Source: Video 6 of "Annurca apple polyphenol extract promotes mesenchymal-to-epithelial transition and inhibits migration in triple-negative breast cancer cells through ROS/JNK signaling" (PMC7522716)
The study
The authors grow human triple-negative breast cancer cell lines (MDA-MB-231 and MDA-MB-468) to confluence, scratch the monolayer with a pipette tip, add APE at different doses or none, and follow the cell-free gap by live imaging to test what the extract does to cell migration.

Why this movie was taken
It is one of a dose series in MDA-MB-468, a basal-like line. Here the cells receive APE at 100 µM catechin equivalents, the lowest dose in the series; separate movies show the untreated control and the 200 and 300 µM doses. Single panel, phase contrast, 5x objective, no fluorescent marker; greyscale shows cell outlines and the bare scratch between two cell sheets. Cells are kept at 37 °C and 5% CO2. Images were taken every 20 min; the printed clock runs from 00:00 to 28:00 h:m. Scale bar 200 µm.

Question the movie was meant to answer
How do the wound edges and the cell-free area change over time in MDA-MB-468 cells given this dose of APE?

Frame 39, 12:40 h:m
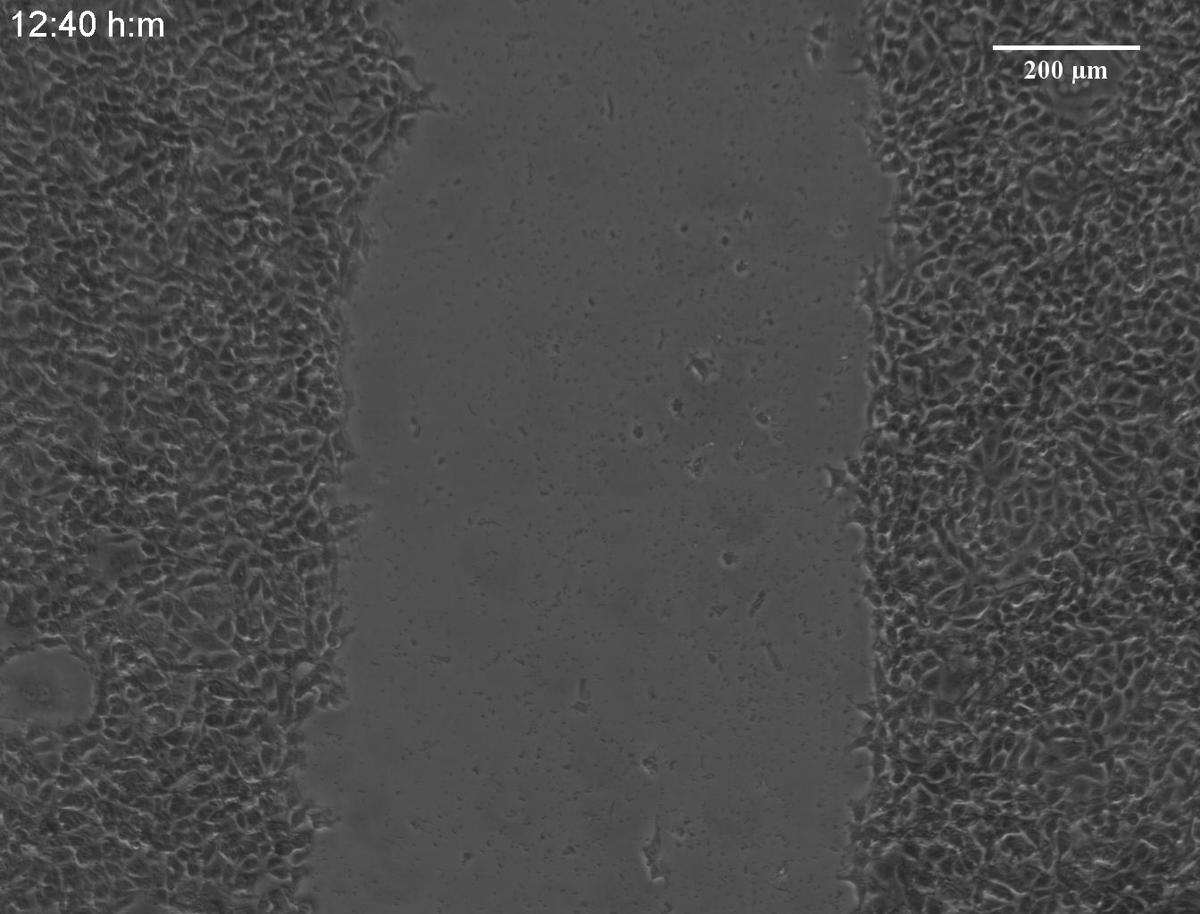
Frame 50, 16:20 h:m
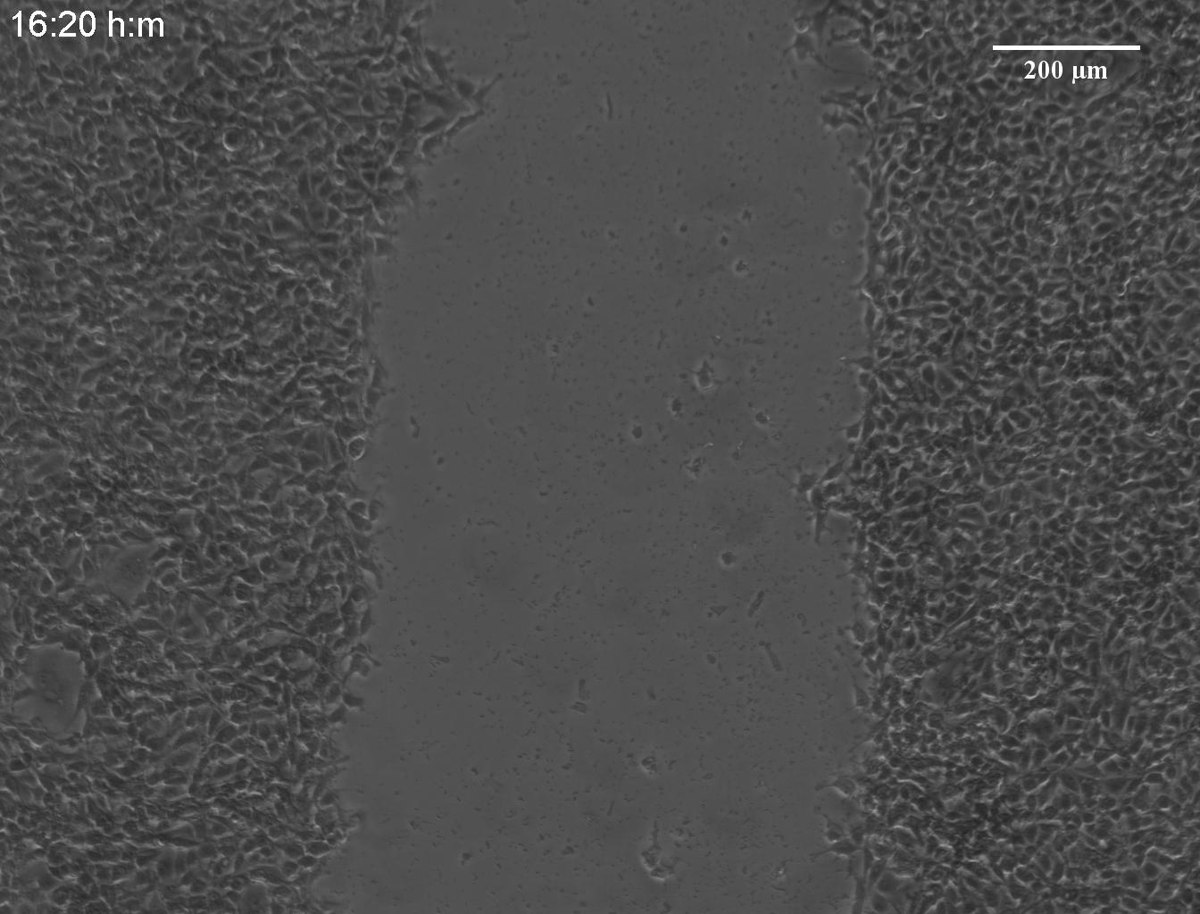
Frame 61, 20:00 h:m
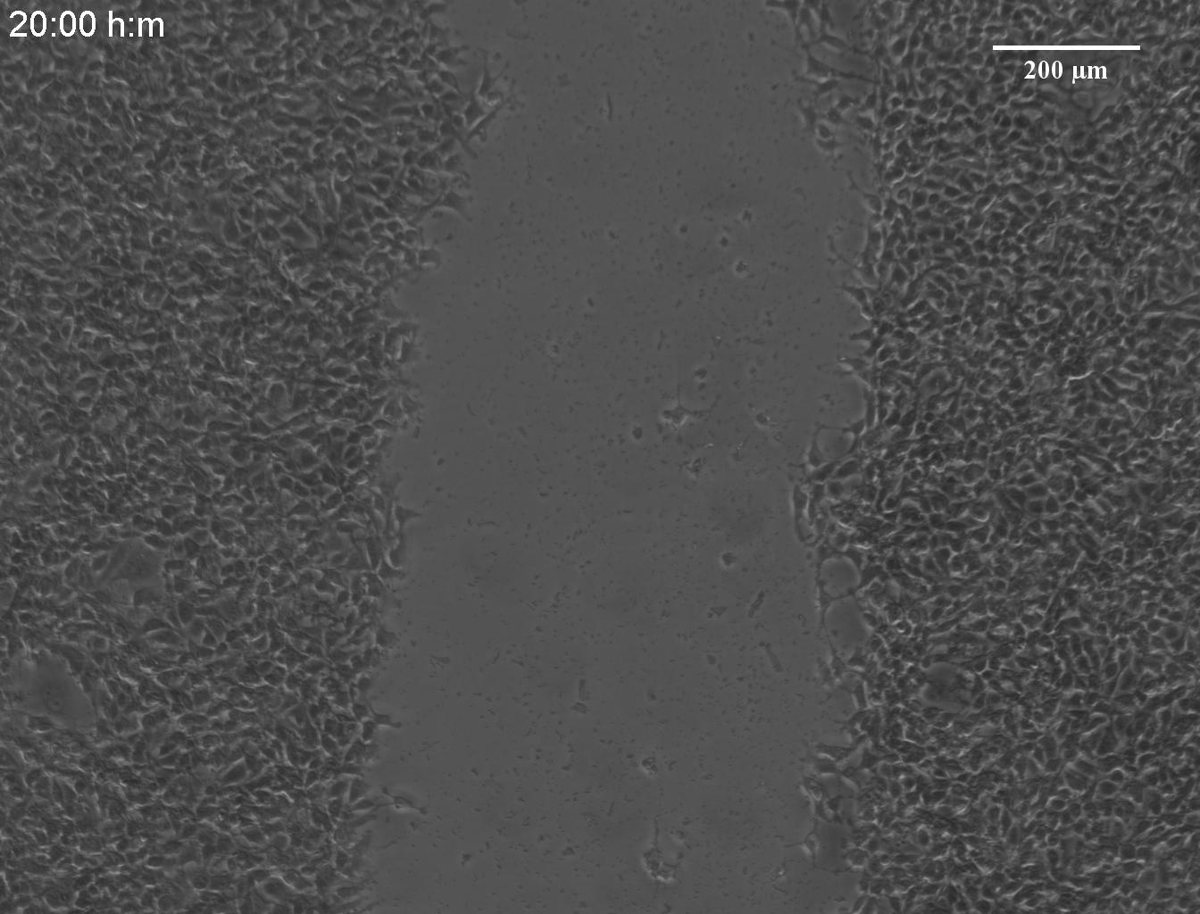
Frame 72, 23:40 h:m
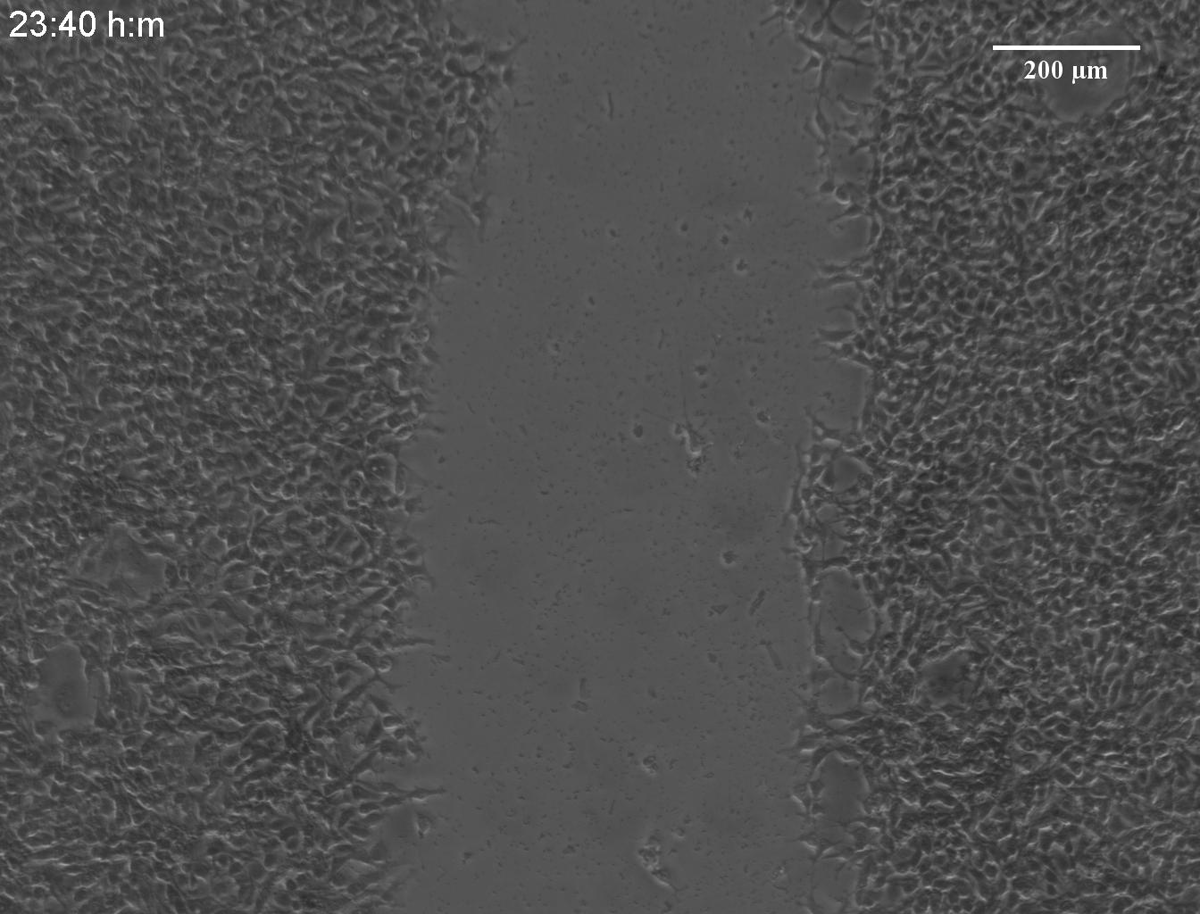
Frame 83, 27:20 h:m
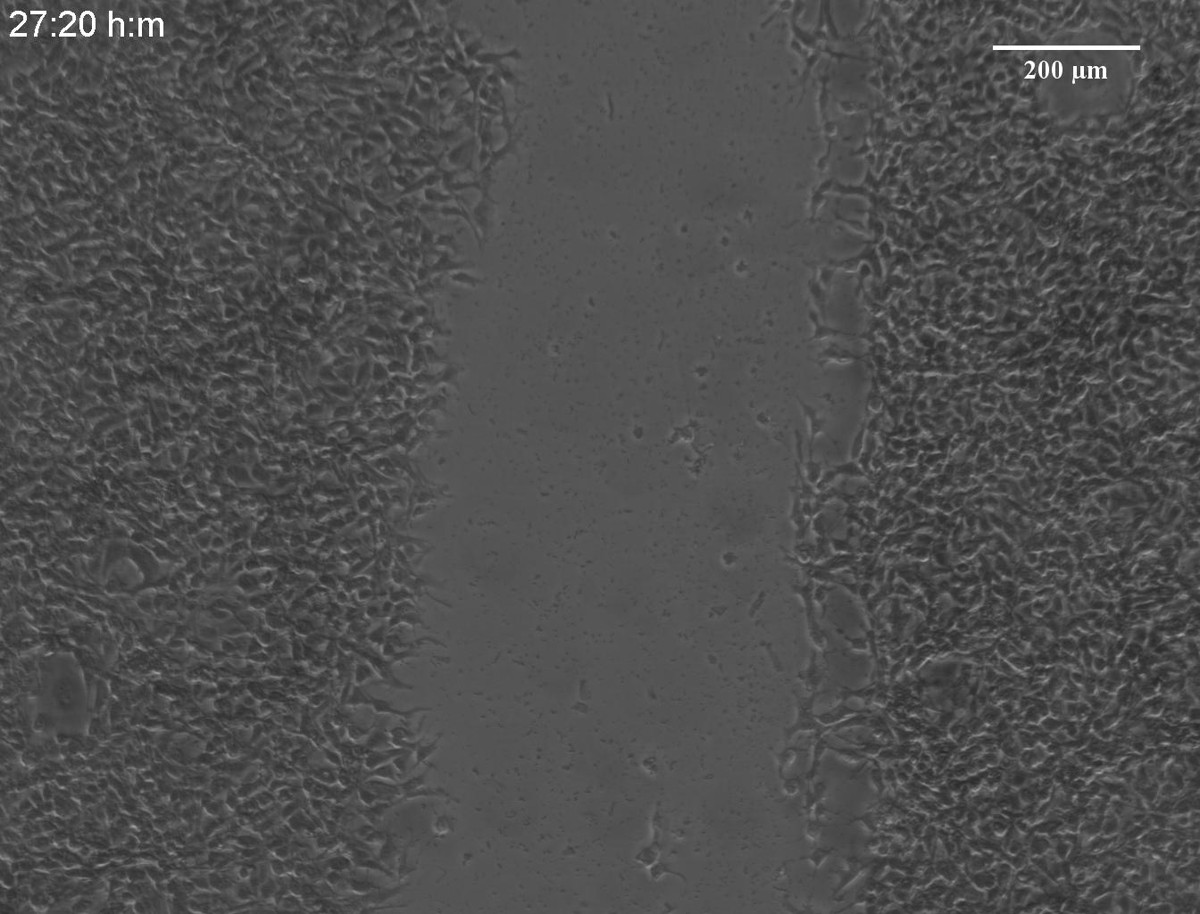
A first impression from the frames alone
Dense rows and outer rim settle on two nearly parallel lines, with smooth windows between them. Seen: this margin straightens by about frame 39. Its dense rows then barely advance for roughly 15 h. Spike tips, the leader cluster and the cells that broke away near the top all come to rest about 70-90 µm ahead, on a roughly common line. From about frame 58, cells span the strip between the two lines, leaving smooth windows with a fairly even inner edge. The notes explain the windows by bridging tension. The alignment of both boundaries along the scratch direction suggests another cause: a band of altered substrate left by the pipette tip (scored plastic or stripped matrix) that cells cross only by reaching a better foothold beyond it. The notes report similar windows in the control, which fits a scratch effect rather than APE. This is inference, because no groove is visible in phase contrast.

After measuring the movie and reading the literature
Stalled cell sheet sends out a thin fringe
On one side of the scratch the packed sheet nearly stops while a fringe of stretched cells grows ahead of it; 6 of the 8 smooth gaps in that fringe darken as if covered by a thin layer of cell, which does not fit bare, damaged plastic.

Nothing here can prove what fills the windows or what the plastic is like: there is no membrane label, no image of the substrate and no insert-made gap. What follows is one margin of one movie, compared with three other MDA-MB-468 wells.

The first reader saw the right margin settle on two lines with smooth windows between, and proposed damage by the pipette tip. The description largely holds. The packed rows advance about 101 µm in the first 12.7 h and about 15 µm in the remaining 15 h, while the opposite margin gains about 113 µm in that later period. A fringe then grows ahead: windows occupy 0% of rows at frame 39 and 62% at frame 85, with median depth 72 µm. The inner edges run nearly along the scratch. The outer line is looser, creeps until about frame 80 and is reached at different times.

The damaged-strip cause is not supported. Debris crosses the future strip without a step and no line is visible before cells arrive. All 8 of 8 windows in this margin lost their debris pattern, and 6 of 8 darkened by 5.9-12.2 grey levels, beyond bare floor near a cell edge. Two open bays darkened little, so their cover is unproven, and sweeping by passing protrusions would also remove debris. That the dark floors are thin cell layers is inference.

Other wells give mixed support. The control makes a similar fringe on margins that kept advancing, and 8 of 10 of its gaps darken, against a noisier baseline. At 200 µM only 3 of 8 do, and at 300 µM the fringe is weak. No other margin exceeds 26% window rows, so something made this one unusual. Depths of 45-79 µm in every well suggest the reach of a stretched cell, but cell length was not measured.

Tissue flow behind the margin falls from 5.5 µm/h to nothing, though the outermost band keeps about 1 µm/h. My best account, at 60%, is a sheet that loses forward flow while edge cells stretch out and partly floor the strip. A hidden matrix defect keeps 15%. Why the right side stopped first is unknown, and one field per dose cannot test an APE effect on it.

The paper plots the late flattening of wound area (Fig. 1c; Fig. S1) but, in what I read, not the fringe. Pipette grooves have been measured by AFM and judged harmless to migration in other cells, and bridging over non-adherent gaps is well described. What is left is a modest, ordinary observation about scratch margins.

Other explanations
1. Band of scored plastic or stripped matrix (about 15%). For: one-sided stall; unusually continuous fringe here; lines along the scratch; weak row-by-row link between the two lines, unlike most other margins (0.7-0.98, though S7 late is -0.09 to 0.21). Against: no step in debris across the future strip (53, 58, 65, 62 spots per 1e4 px² at 40-74, 74-108, 108-142, 142-176 µm from the starting edge); no line visible before cells arrive; 6 of 8 windows darken as if covered, though cover does not exclude a poor surface; control margins cross the equivalent distance without stalling and make a fringe later; AFM grooves judged no impediment in other cells. Invisible matrix loss is not excluded.
2. Suspended bridges pulling over bare floor (about 15% as main cause). For: thin spanning cells, smooth concave inner edges; the 2 light bays and 5 of 8 S7 gaps may be bare. Against: 6 of 8 windows here darken.
3. APE effect (about 5% for the fringe itself): it also occurs in the untreated control. With one field per dose, the one-sided stall and larger fringe extent cannot be tested.
4. Drift, focus or threshold artefact (under 5%): drift after frame 39 about 1 px; gap debris stable over the same interval.

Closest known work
Nearest for the proposed cause: PMC6718675 (opened in passages). AFM of pipette scratches (150 g) found relief rising from 40 to 160 nm, grooves parallel to the scratch, judged no impediment to migration. Differs: equine tenocytes and chondrocytes, no stalled front or windows.
Nearest for the form: PMC4309897 (opened in passages). Keratinocyte sheets close non-adherent gaps by contractile cables, and earlier suspended bridges are cited. Differs: patterned non-adhesive surface; here 6 of 8 windows darken as if covered.
PMC12731330 (abstract only): lists matrix damage as a scratch-assay limitation.
PMC7522716 (source, opened): area plateau only.
Left as new: only the description of this fringe at MDA-MB-468 scratch margins; not found in these searches, which covered titles and abstracts.

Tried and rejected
Debris-free band as a mark of the tip: suggested by eye at frame 39, rejected by spot counts. The shared 866 px stall in S6 and S7 as a camera-fixed artefact: rejected, since the control passes there near frame 20 and the S7 edge is tilted. Debris loss alone as proof of cover: rejected, because two bays lost debris with little darkening. A general claim that such windows are covered in all wells: dropped after the S7 count (3 of 8). Whole-margin dense-front SD was distorted by mask holes, so straightness is given for window rows only.

